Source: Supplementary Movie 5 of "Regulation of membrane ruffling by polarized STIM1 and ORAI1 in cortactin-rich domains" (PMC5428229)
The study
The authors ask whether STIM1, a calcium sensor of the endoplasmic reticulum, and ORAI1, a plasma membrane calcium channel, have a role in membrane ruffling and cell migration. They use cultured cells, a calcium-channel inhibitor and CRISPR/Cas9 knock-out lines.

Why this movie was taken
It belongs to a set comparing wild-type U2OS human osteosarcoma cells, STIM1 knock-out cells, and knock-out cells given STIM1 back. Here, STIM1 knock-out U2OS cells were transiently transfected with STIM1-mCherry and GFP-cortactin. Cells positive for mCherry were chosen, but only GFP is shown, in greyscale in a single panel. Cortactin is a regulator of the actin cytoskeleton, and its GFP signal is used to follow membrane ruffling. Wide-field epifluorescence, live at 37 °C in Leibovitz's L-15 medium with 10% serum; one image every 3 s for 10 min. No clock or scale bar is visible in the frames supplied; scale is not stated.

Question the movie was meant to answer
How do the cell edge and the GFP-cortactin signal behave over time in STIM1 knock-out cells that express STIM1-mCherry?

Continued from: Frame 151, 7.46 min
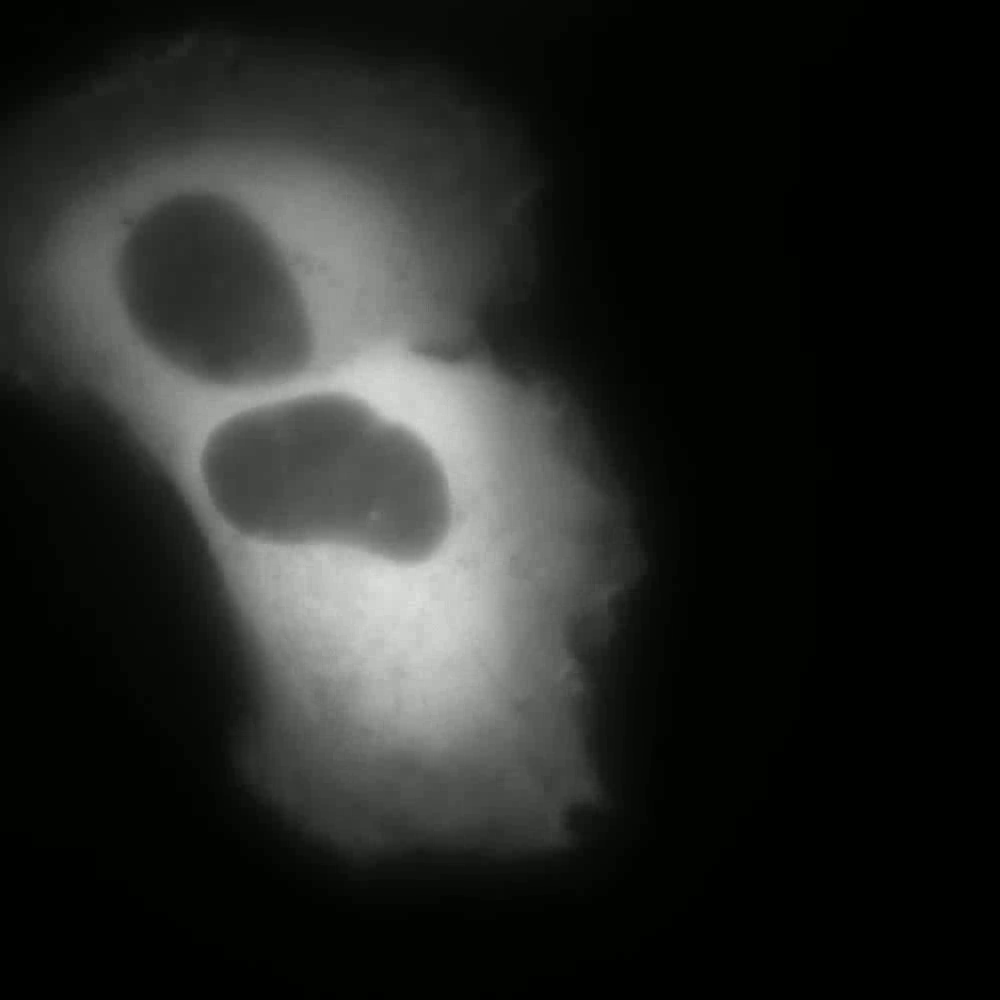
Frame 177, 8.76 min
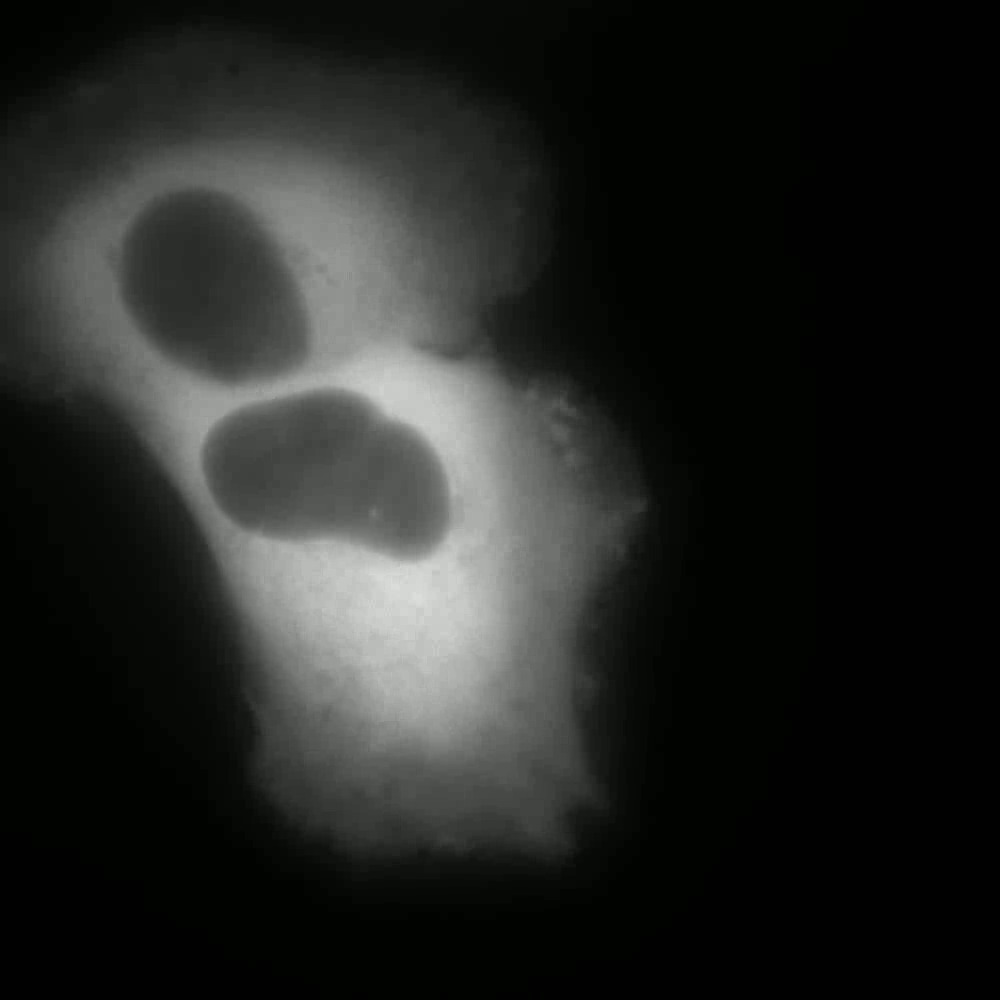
The brighter cell carries its fourth protrusion into ruffling, and the active part of its margin shifts toward the neighbour. The point of furthest reach passes along the margin, covering about 40% of the nucleus's length in roughly a minute, so the protrusion travels sideways as a wave rather than rising and falling in one place. At the lower end of the protrusion, a cortactin-rich fold sharpens by about 7.7-7.9 min, then disperses by 8.3 min as that edge draws in, leaving a smoother, more concave stretch below. Meanwhile a thin, rounded sheet spreads nearer the neighbour. A small cortactin focus appears there at 8.1 min, and by 8.8 min irregular patches have built up well behind the sheet's front, close to the earlier edge.

These patches brighten after the sheet has advanced, so they are not simply leftovers of an old ruffle. Probably membrane folded back onto the upper surface, or branched actin assembled anew behind the front; wide-field imaging cannot separate these.

At the lower corner, the notch stays open for most of the interval and only begins to fill with faint membrane at its end, so that retraction lasted more than a minute. The neighbour's free side loses its fold and becomes a smooth lobe, while both nuclei stay in place.

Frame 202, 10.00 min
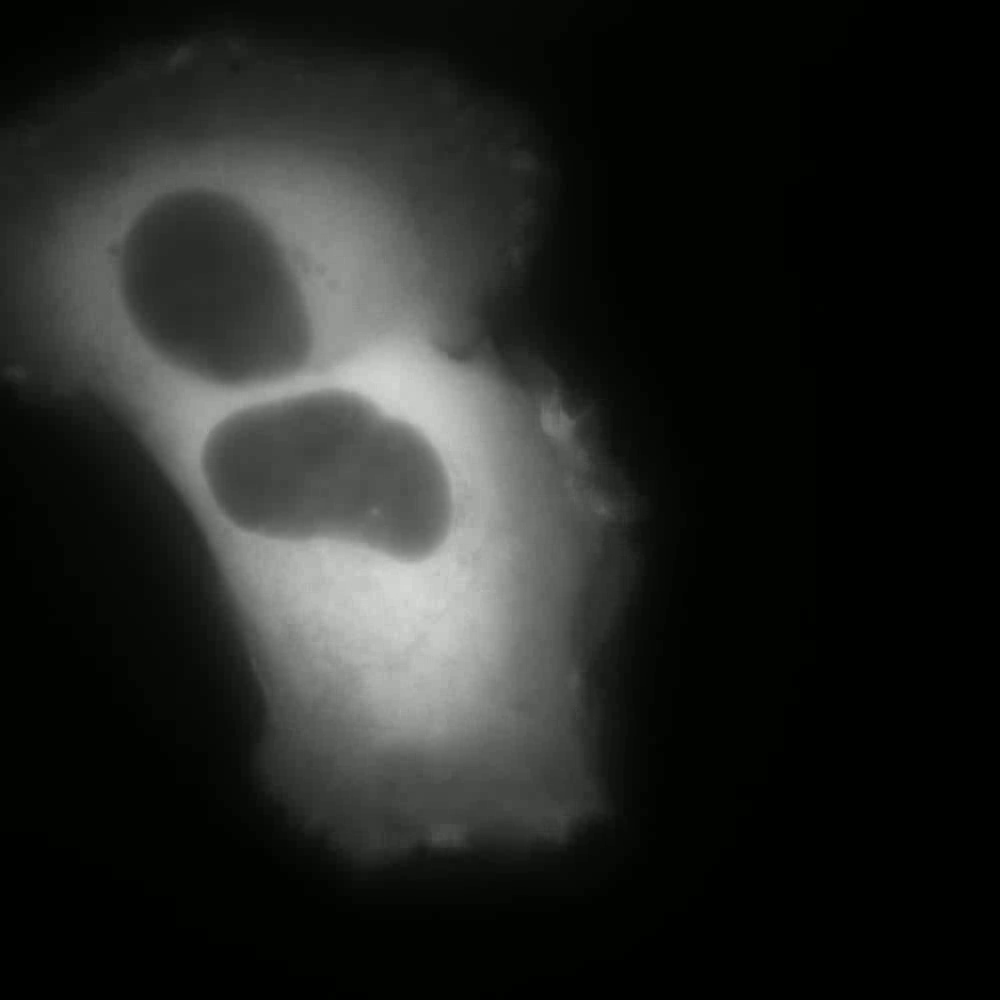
The brighter cell completes its fourth protrusion-to-ruffle cycle and begins spreading on either side of it. The patches behind the sheet's front sharpen into a fold by about 9.15 min and join, through a cortactin-rich line, a second focus at the lower end. Both folds move toward the cell body, the lower one by about a seventh of the nucleus's length in a minute, while the sheet beyond draws in, so folding back of the sheet probably explains much of the accumulation. The upper fold then condenses into a bright spot by 9.8 min while the lower focus fades. Meanwhile a thin, rounded sheet emerges toward the neighbour, and from about 9.6 min another fills the concave stretch below, which was therefore only temporarily quiet.

The lower-corner notch fills by about 9.5 min and cortactin gathers on the cell's lower margin. The neighbour regains patches along its free side and far rim.

Across ten minutes, these STIM1-re-expressing cells rebuild and dismantle cortactin-rich edges repeatedly. The neighbour's nucleus shifts by under a tenth of its length away from the contact and the brighter cell's by less. That shows ruffling without clear migration; attributing it to STIM1 requires the knock-out comparison.

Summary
Cells extend flat lamellipodia by Arp2/3-driven assembly of branched actin, which cortactin binds and stabilises (PMC11102864). Poorly anchored sheets can lift and fold back as ruffles. In these two STIM1 knock-out cells expressing STIM1-mCherry, most GFP-cortactin stays in a diffuse cytoplasmic pool, while a small part concentrates at changing edge sites. The brighter cell begins with a corner ruffle that spreads into a patch by about 0.6 min and loses its excess cortactin over the next one to two minutes. Its outer margin then goes through four protrusion-to-ruffle cycles: thin sheets start near 0.3-0.5, 2.2, 4.5 and 6.7 min, and cortactin-rich folds follow near 1.1-1.5, 3.0-3.4, 5.5-5.8 and 7.7-9.2 min. The folds move back toward the cell body at about a tenth to a fifth of the nucleus's length per minute, as ruffles do. The last protrusion also travels along the margin toward the neighbour. Old folds shrink to compact spots or fade as new sheets spread, probably recycling actin. New sheets are spreading again by 9.6-10.0 min. The neighbour makes weaker rims, folds and thin lobes. The brighter cell's long concave side stays smooth. The nuclei shift by less than a tenth of their length, and neither cell clearly migrates.

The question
The movie clearly answers how the edge and cortactin behave in these two cells. Cortactin gathers in folds that form, move inward and disperse within tens of seconds to a couple of minutes, while the margin repeatedly extends and withdraws. The corner ruffle at 0.00 min, outer-margin folds at 1.64 min, compact remnants at 5.12 min, broad sheet with few folds at 7.46 min and renewed folds at 10.00 min show this. It answers only partly whether STIM1 matters: knock-out and wild-type cells are not in this movie, STIM1-mCherry and calcium are not displayed, and two cells are few. In the companion movies, cortactin-rich folds stand out most in the wild-type cells and least in the knock-out, with this movie between them, but one clip per condition at differing brightness cannot establish rescue. Folded membrane may also exaggerate recruitment in wide-field.

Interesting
1. One outer margin repeats protrusion, with peaks about 1.3 to 3 min apart at any one place, and the last peak passes along the edge, covering about three quarters of the nucleus's length in 1.7 min. Local feedback between actin assembly, adhesion and membrane tension could pace and spread it. The repetition is clear, but so few, uneven cycles do not prove a rhythm. Kymographs from many cells, with an adhesion marker and local calcium imaging, would test this.

2. The long concave side stays smooth while convex edges and corners ruffle. Concavity alone does not forbid protrusion, since a concave stretch of the outer margin fills with a new sheet from 9.6 min. In fibroblasts on square islands, lamellipodia form mainly at corners, where adhesions and traction concentrate, and paxillin restricts Rac activity there (PMC3237434). Tensed actin cables or local Rac inhibition may likewise suppress protrusion here. The asymmetry is clear, its cause a guess. Cutting the edge by laser, inhibiting myosin, or activating Rac there with light would separate these ideas.

3. A small bright focus persists over the brighter cell's nucleus and shifts slightly with it throughout. It could be cortactin on an endosome above or below the nucleus, a nuclear accumulation, or autofluorescence. Persistence is fairly certain, identity unknown. Confocal sections with nuclear-envelope and endosome markers, plus photobleaching recovery and untransfected controls, would distinguish them.

